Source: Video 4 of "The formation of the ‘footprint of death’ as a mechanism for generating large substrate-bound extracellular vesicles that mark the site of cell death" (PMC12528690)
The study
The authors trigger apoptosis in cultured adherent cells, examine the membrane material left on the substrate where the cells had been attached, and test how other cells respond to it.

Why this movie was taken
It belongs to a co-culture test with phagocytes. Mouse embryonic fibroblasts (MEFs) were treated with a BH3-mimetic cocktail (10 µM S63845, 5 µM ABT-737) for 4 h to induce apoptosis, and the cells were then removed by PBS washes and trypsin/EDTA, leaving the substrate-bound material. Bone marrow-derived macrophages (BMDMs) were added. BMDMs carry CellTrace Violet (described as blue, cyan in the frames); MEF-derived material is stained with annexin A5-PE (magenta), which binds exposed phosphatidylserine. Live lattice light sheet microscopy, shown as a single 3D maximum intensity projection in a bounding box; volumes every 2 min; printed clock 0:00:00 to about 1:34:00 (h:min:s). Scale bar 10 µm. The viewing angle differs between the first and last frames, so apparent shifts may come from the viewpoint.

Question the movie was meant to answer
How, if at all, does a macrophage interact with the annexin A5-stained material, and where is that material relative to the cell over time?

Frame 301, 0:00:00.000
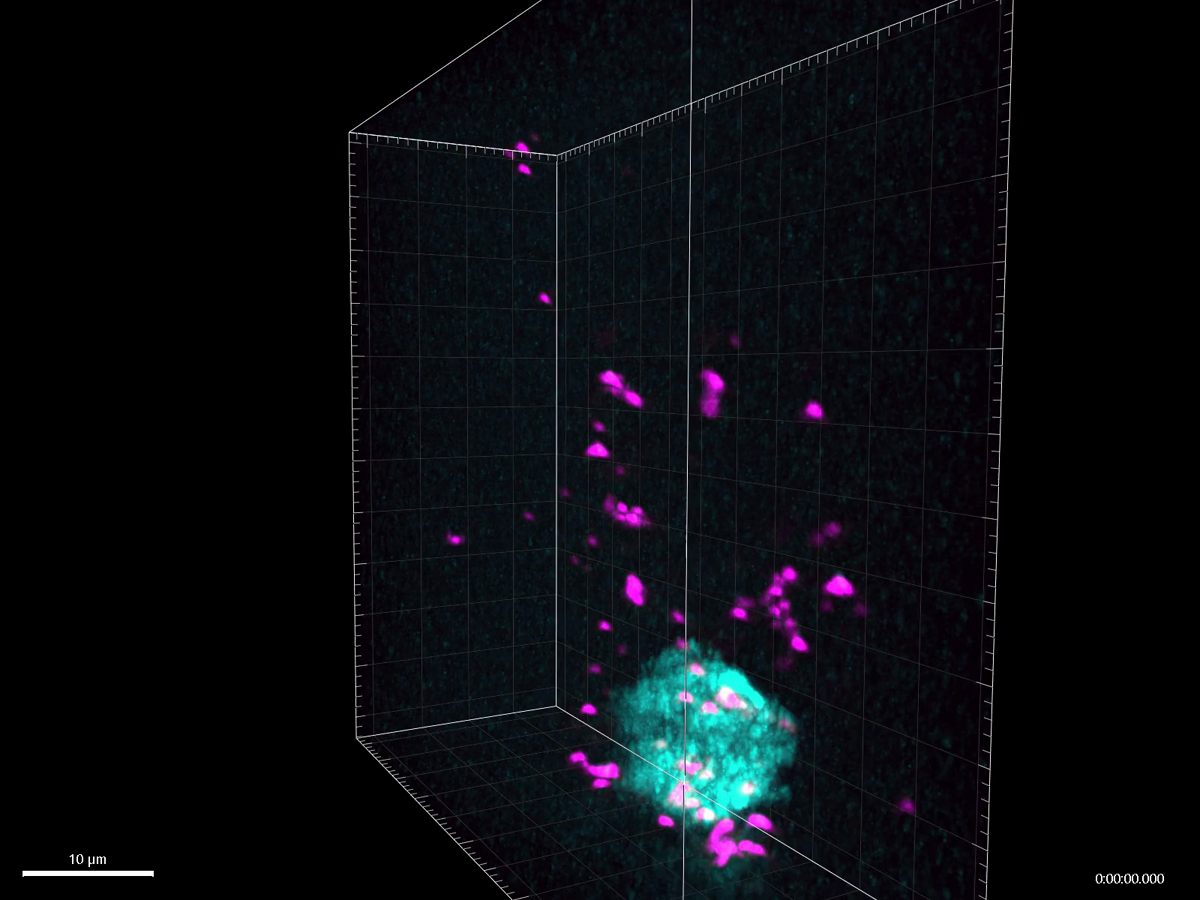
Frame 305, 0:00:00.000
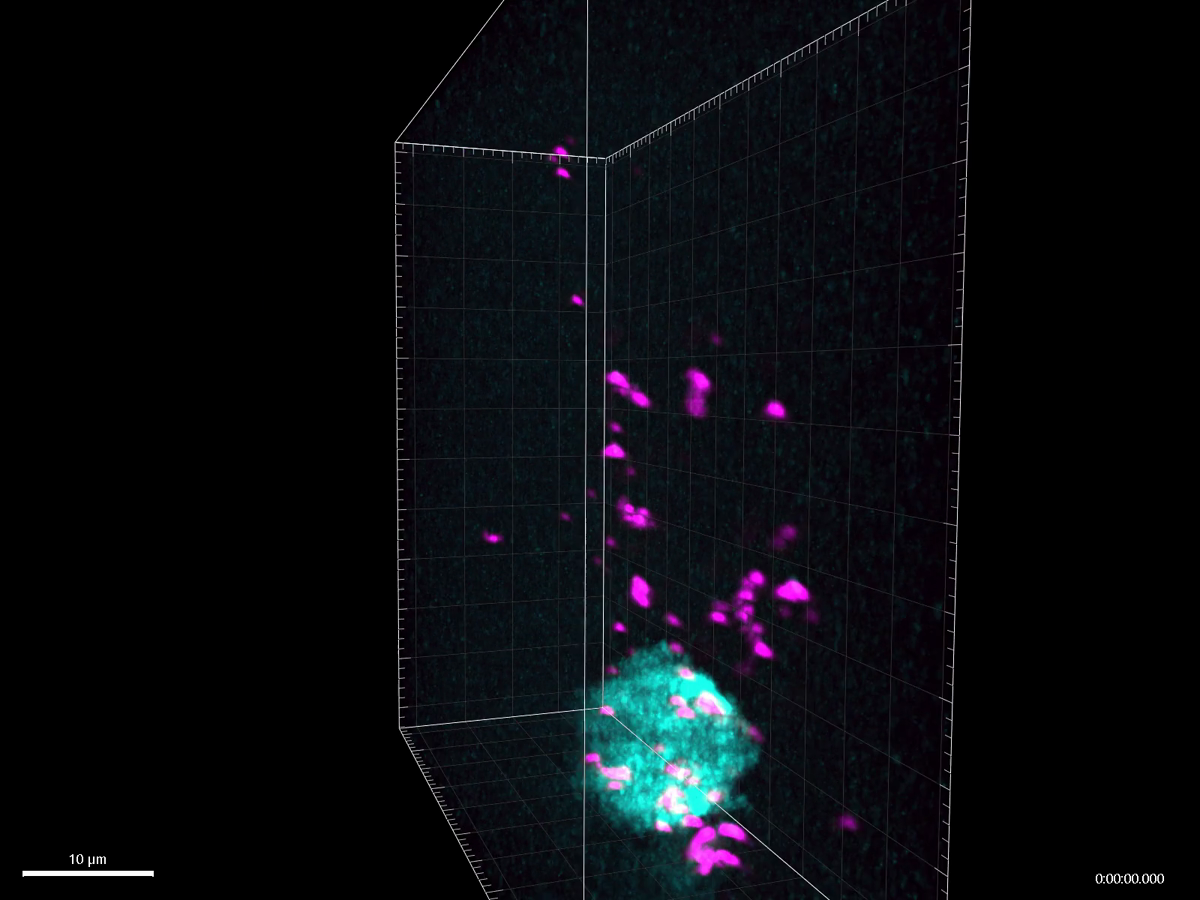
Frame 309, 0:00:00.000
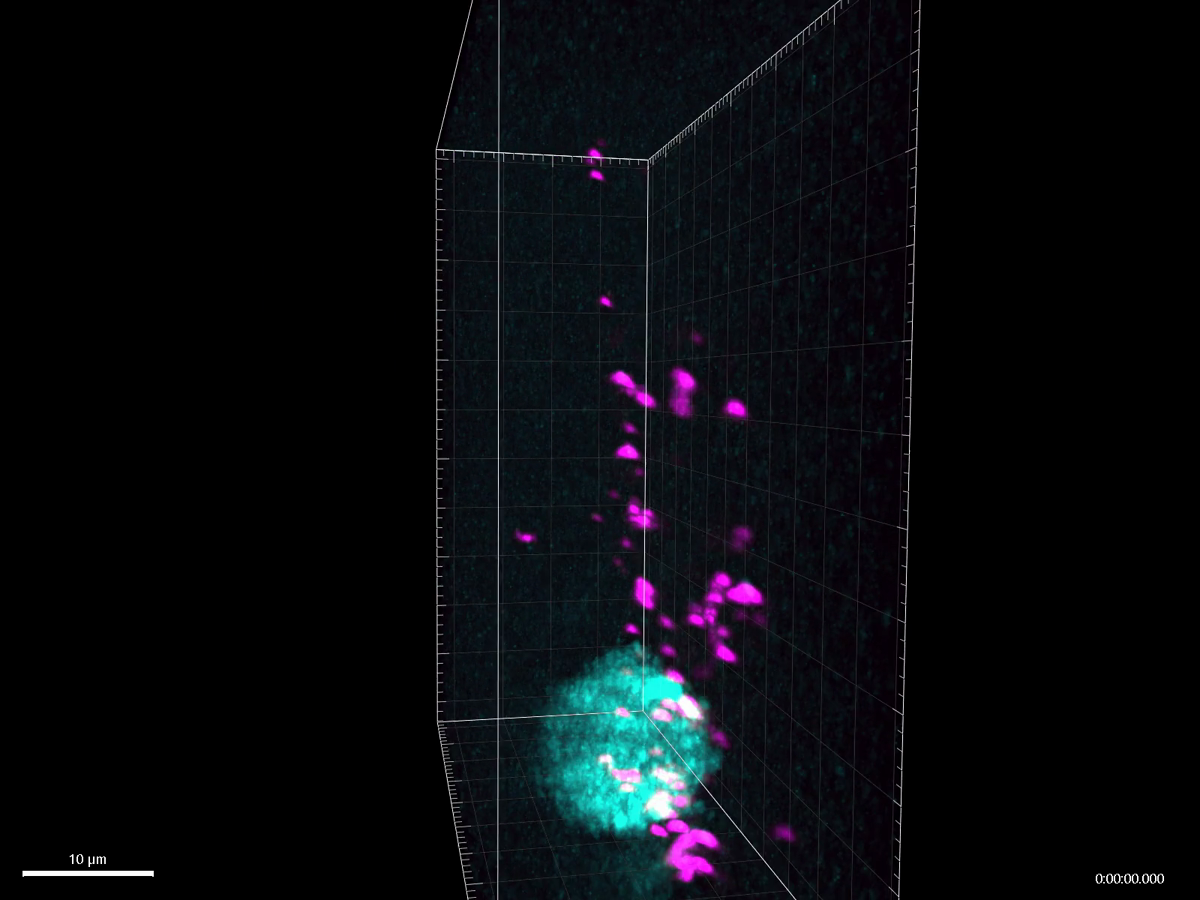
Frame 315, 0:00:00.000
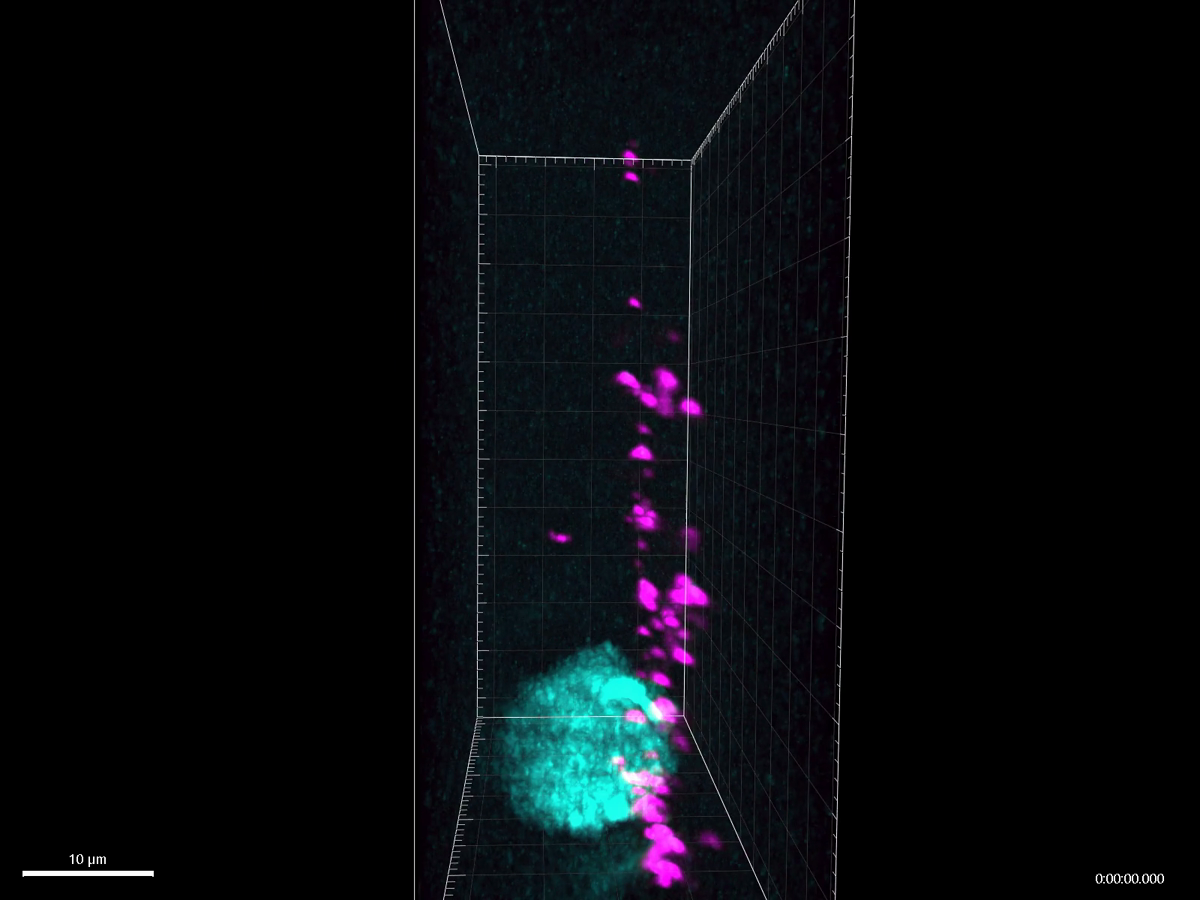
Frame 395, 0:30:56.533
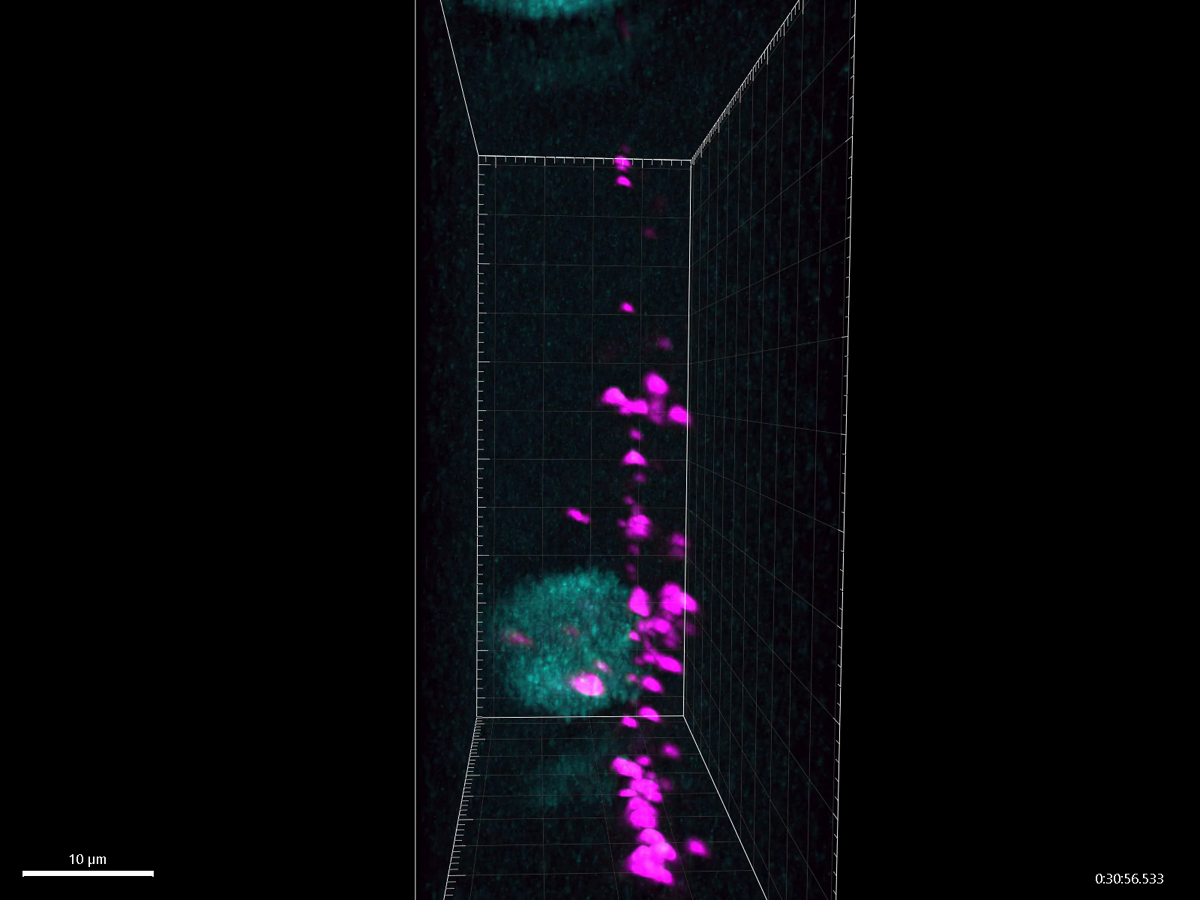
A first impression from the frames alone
Cargo appears to rotate around the macrophage as it jumps, as if the whole cell rolls and peels remnants up. Seen: between about 25 and 31 min (frames 385 to 395) a faint annexin A5-positive body moves from the cell's trailing side to its top. My rough contact-sheet estimate is a swing of about 70–75 degrees about the cell centre at nearly constant radius. The large basal piece swings the same way by roughly 55–60 degrees, to about 4 µm up near the trailing edge. Geometry: a sphere about 10.5 µm across that rolls 6–7 µm turns about 70 degrees and lifts a base-attached object 3–4 µm toward its rear. Inference: remnants stuck to the surface may be lifted by rolling of a poorly spread cell, with no phagocytic cup. This rivals the notes' actin pulling and would make trailing-side height weak evidence of engulfment. Caveats: the faint body's identity between frames is assumed, the step is partly along the line of sight, and the view at 58 min after the second jump does not clearly show the same rotation.

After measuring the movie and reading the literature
In one jump, cargo turned like a roll
In one 2-minute jump, two pieces of dead-cell debris on a round macrophage turned about as far as if the cell had rolled like a ball, but most of its other long moves did not show this and it is untested whether rolling lifts debris off the surface.

The first reader saw annexin-stained debris swing around a macrophage and proposed that the cell rolls and peels remnants up. The swing is there in one jump of one cell. Rolling is the likeliest cause of that jump, but a general habit of rolling is not established and peeling is not shown.

The missing tests come first. A dye marker on the same cell would separate rolling from movement of contents inside it. The weak dye spots I could find favoured no rotation in the key jump (0.58 against 0.12), but the same detector failed on a second cell where a granule plainly moves, so it settles nothing. Over 23 larger steps rolling fits best in 11, no rotation in 9 and reverse rolling in 3; rolling is not significantly better than no rotation (p=0.34). Faster imaging, surface beads and flow or actin tests cannot be run here.

The movie shows the same volumes from front and edge, so I calibrated both views to about 1 pixel. The macrophage is a ball of radius about 5.4 µm resting near the remnant layer. Between 28 and 30 min it moves 5.9 µm. A ball rolling that far would turn 62°. The faint body turns 59°, landing within 0.3 µm of the prediction, against 3.8 µm without rotation. The large basal piece turns 61° the same way, with a looser, non-rigid fit. A streak seen just before the jump lies outside the cell. Identity is inferred: a swap of the two bodies also fits, with the wrong axis and reversed brightness.

Elsewhere the evidence is mixed. A second macrophage's granule turns in the rolling sense in 2 of 3 steps, one of them with a poorly placed centre. Across steps, cargo turns forward more than backward (p=0.004) and better along the true travel direction than random ones (p=0.0075). But of the first cell's five longest steps, one clearly fits rolling, one marginally and three do not.

The faint body was already about 6 µm up before the jump, and the large piece rose about 2 µm and later sank again. In this cell, then, height changed without any visible uptake step, a caution for reading engulfment from position. It does not disprove engulfment: the faint body lies inside the cell outline.

The parts of the paper read describe grabbing and internalisation, not rolling. Rolling tracked by inner particles is known in leukocyte-like cells under flow.

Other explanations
1. Cargo lags behind, or actin drags it rearward, with no rotation of the cell. For: no rotation fits 9 of 23 steps best, and the weak dye-spot test favoured it in the headline jump. Against: in that jump B, above the centre, moves forward relative to the cell while L, below, moves backward; error 3.8-4.5 µm. About 10%.

2. Mistaken identities. For: only 2 bodies; a swapped pairing fits more tightly (residual 0.37 µm, 139°, axis 105° off), and several other spots could be L. Against: the swap reverses the brightness; B keeps radius 3.9-4.1 µm over volumes 12-17. About 13%.

3. Flow of cytoplasm or cortex turning contents inside a cell that does not roll. No valid surface marker excludes it. About 12%.

4. A floating or slipping cell turning in fluid. Fits the intermittency and the second cell's 3-8 µm steps; it overlaps with the main explanation, since outlines stay near the plane.

5. View artefact: rejected; the camera is fixed across the jump and two calibrated views agree.

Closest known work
PMC5349612 (opened): tracks spots inside HL-60 cells to measure rotation while rolling on P-selectin in shear flow, uses v = rω for traction and notes transient detachment. Same: inner particles as rotation markers, displacement over radius, intermittent slip. Differs: imposed flow, selectin surface, own granules. Left as new: a round macrophage on an apoptotic footprint, without imposed flow as described in Methods, whose debris cargo turns in one jump.

PMC4928115 (abstract only): rolling neutrophils, tethers, forward microjumps, under flow.

PMC9512794 (abstract only): phagosome translation and rotation inside cells.

PMC12528690 (source, opened): engulfment and strand grabbing, no rolling in what was read.

Searches for rolling macrophages with cargo gave no direct match.

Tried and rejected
- Comparing frames 385 and 395 directly: two volumes lie between.
- The streak in frames 391/393 as the faint body: lies outside the cell.
- First blob thresholds: picked up grid lines, ghost matches.
- Rolling in every step: rejected.
- Rolling significantly better than no rotation overall: not found, p=0.34.
- Weak dye spots as a marker on the first cell: favoured no rotation for the jump, but failed its positive control.
- Peeling as the origin of high cargo: B was high beforehand.
- Video 3 as a repeat: spread, strand-pulling cell, by eye only.

